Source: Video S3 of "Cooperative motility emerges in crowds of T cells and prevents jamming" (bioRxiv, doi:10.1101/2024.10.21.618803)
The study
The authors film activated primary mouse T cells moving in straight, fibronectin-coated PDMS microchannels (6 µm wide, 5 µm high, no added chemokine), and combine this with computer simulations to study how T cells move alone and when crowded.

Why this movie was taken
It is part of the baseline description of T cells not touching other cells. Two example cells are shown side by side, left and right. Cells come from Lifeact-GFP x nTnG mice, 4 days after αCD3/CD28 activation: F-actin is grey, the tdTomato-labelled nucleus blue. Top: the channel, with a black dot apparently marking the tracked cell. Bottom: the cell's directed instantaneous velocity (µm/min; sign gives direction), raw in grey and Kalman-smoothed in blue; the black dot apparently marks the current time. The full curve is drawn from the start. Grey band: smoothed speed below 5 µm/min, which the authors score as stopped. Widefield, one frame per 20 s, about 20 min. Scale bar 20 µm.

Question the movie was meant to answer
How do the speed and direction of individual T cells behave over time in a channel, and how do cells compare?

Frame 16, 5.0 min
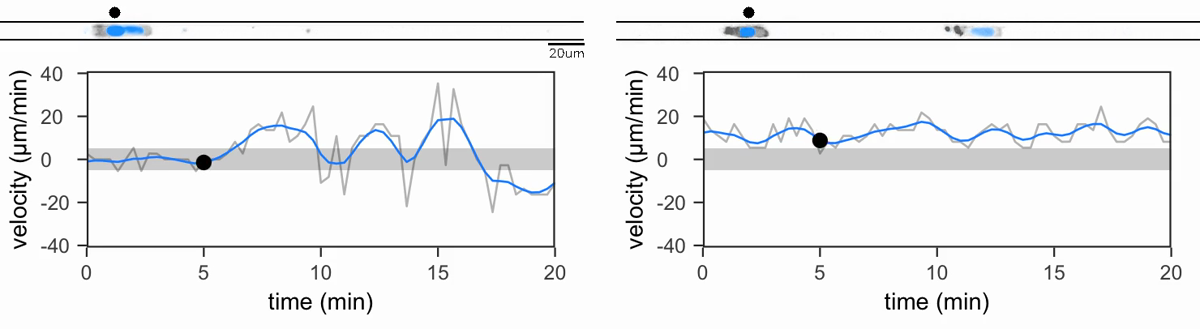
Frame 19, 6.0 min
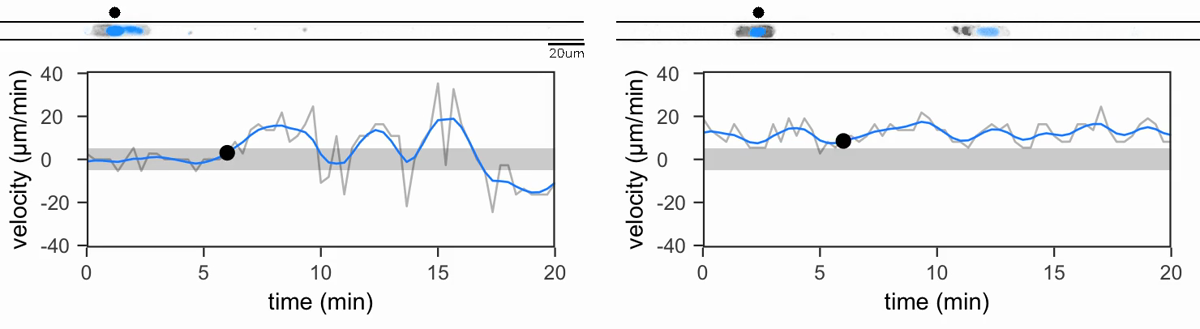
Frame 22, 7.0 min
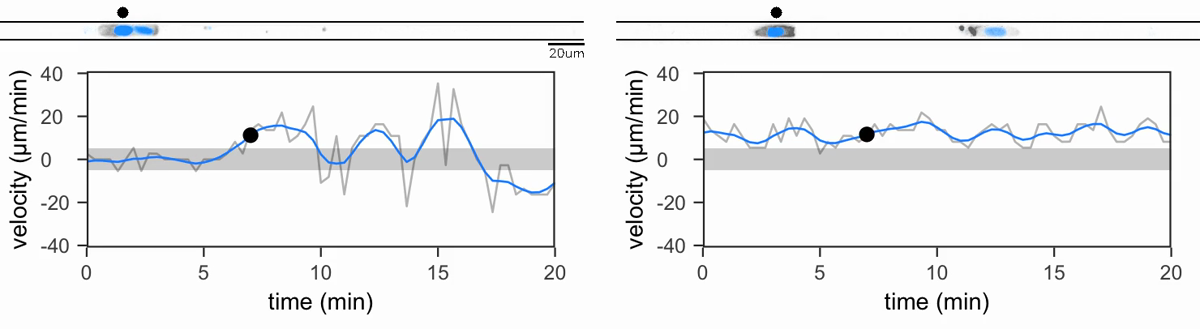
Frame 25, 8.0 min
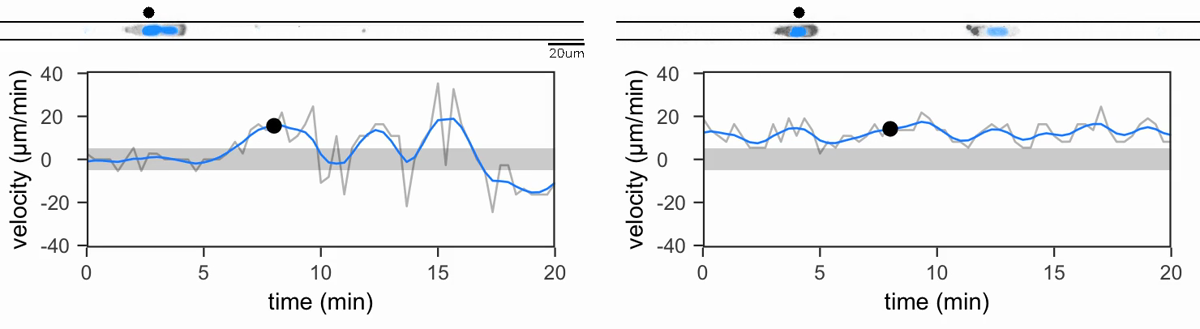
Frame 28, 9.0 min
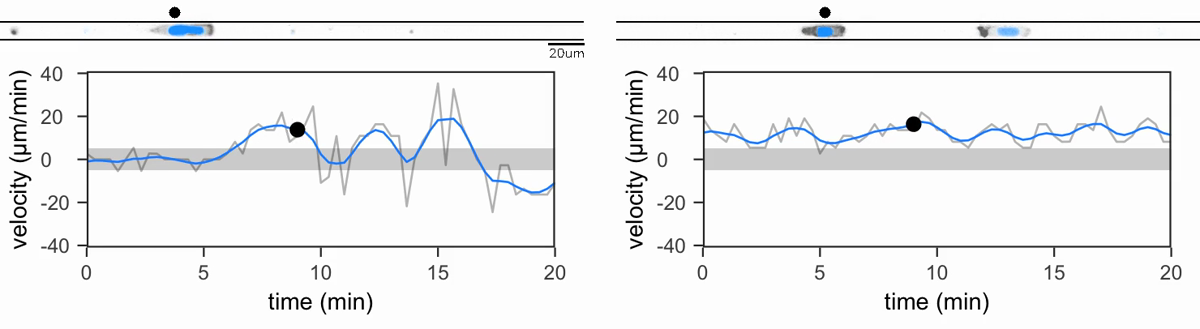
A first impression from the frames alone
The two cells speed up and slow down at nearly the same times in mid-movie. In the frames, both smoothed traces are low near 5 min, rise to a peak (left about 8.3, right about 9.3 min), bottom near 10.7-11 min, peak again near 12.4-12.5 min and bottom again near 13.7 min. At the two later troughs the left cell slips back, particles on both sides of it also move back, and the right cell slows to about 8-9 µm/min without reversing. Inference: if the two cells were filmed together in one device, a shared input (pressure or flow pulse, temperature, stage or focus drift) could add to a weakly anchored cell and merely slow a well-anchored one. Persistence would then partly report grip on the wall. The traces separate after about 16 min, when the left cell reverses as the right one peaks, and they may come from different recordings, so chance is a serious alternative.

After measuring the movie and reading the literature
Matching speed changes in two cells: coincidence
Two T cells filmed in separate channels seem to speed up and slow down together for about ten minutes, but the match is no better than chance, and in a larger field of 26 channels cells in different channels showed almost no shared rhythm.

Whether the two clips were filmed at the same moment could not be established, so the shared-pulse idea cannot be tested directly on this pair. What can be tested speaks against it.

Two T cells crawl in separate channels. The first reader saw their speeds rise and fall together from about 5 to 15 minutes. The timings are real: both curves peak at 12.3 min and dip at 13.7 min, and three other events lie within 1.3 min. But the agreement depends on the window. There r is 0.66; over the whole clip it is 0.13, and a third of circular shifts do as well. Nuclei measured directly give r=0.11, and the left cell is unrelated to the second right-channel cell (r=-0.01).

Video S1, another recording, shows many channels in one field. Across 26 channels (320 pairs) velocities share almost nothing: mean r 0.020, null SD 0.011. At p=0.047 a weak common input remains possible, but adding only 1 µm/min would give 0.085. Neutrophils in S7 give 0.001 over 405 pairs, without an injected control. In four S1 channels lone T cells shuttle at periods of 9.0, 7.4, 5.5 and 5.3 min, for up to 90 minutes. Such rhythms overlap for a while by accident: 45 of 219 pairs from different channels contain a window as good as the one noticed, and time reversal changes nothing.

The idea that persistence reports wall grip under a shared push therefore loses its main support.

The moving particles are another matter. Two of two measured particles follow the left cell (r=0.91 and 0.88) while fixed debris stays put. In S1 one particle copies a train 460 µm away (r=0.98); a second does so weakly (r=0.32). Non-touching cells in one channel share fluctuations (r=0.29, 176 pairs), but 84 pairs come from one channel, 4 of 15 channels are near zero, and the 7 authors' circled pairs are inconclusive (r=0.22). A moving fluid column is my inference; cause and direction are untested. In the stopped phase tracers move more than the cell, which argues against the cell as sole driver.

The paper plots both cells in Fig. 2d,e and argues against contact-free interaction because alignment is flat with distance (Fig. S4). Fluid coupling need not vary with distance, so that test could miss it. The nearest opened papers treat convection in such channels and cells as plugs (PMC6510777, PMC11495937).

Verdict: the cross-channel synchrony is most likely coincidence; within-channel coupling is a lead for a bead experiment.

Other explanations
1. SHARED PRESSURE OR FLOW PULSE across channels (~4%). For: tracers move on both sides of the left cell; the clips may come from one recording (Fig. 2e divided by movie values is about 1.16 for both cells, raw peaks about 41 vs 35.4 and 28.7 vs 24.7, figure read by eye; and the legend says 'a different movie than Video S1'); S1 p=0.047. Against: whole-clip r=0.13, nuclei r=0.11 and -0.01, different periods per channel in S1. Common start time is not stated.
2. TEMPERATURE or other slow common modulation (~3%). Against: unsigned speeds of 317 S1 pairs in different channels correlate at 0.001 (null SD 0.015).
3. STAGE OR FOCUS DRIFT (~1%). Against: left fixed debris stays within about 1 px. Focus not tested; right clip not testable.
4. SMOOTHING makes unrelated traces look alike; part of the chance explanation.
5. FLOW CONFINED TO ONE CHANNEL (favoured for the tracers only). For: 2 of 2 left-channel particles follow the cell. Against the cell as sole driver: in the stopped phase the particle moves about 2.8 times as much as the nucleus by regression, above the roughly 2 expected on the axis of a column pushed by a plug, so some fluid may slip past the cell or other cells outside the frame may drive it. Which drives which is unresolved.

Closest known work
Nearest opened: PMC6510777 (passages): T cells in dense microchannels; authors warn that pressure gradients (e.g. evaporation) can drive convection and saw no bulk convective motion of T cells. Same worry about flow; different in that no velocity correlation between cells is tested in the passages read.
PMC11495937 (opened, passages): imposed pressure on confined HT-1080 cells; beads stop in tight channels holding a cell and slow in moderate ones. Same physics (cell as plug); flow is imposed and neighbour coupling is not the subject.
PMC4798282, PMC4334969 (openings only): T cell motility statistics in lymph node, the second treating drift artefacts.
Left as new: nothing for the synchrony. For the lead only, velocity correlation of non-touching cells and debris within one channel; other searches gave nothing closer, but the keyword search is coarse.

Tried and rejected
- Fixed debris as a jitter signal to prove simultaneous filming: no usable fixed object in the right panel, so acquisition time is undecided.
- First between-channel test on all track fragments: r=0.027 with a falsely narrow null (±0.003), as train cells are not independent; replaced by whole-channel shifts.
- The sc-track version had poor sensitivity: an injected 1 µm/min signal moved mean r only from -0.014 to 0.012, 2 µm/min to 0.097. The channel-averaged version was used instead.
- First same-channel test by nuclear separation included members of one train; replaced by requiring a clear gap.
- Rear-edge tracking of the left cell in the stopped phase was corrupted by adjacent fixed debris and not used.

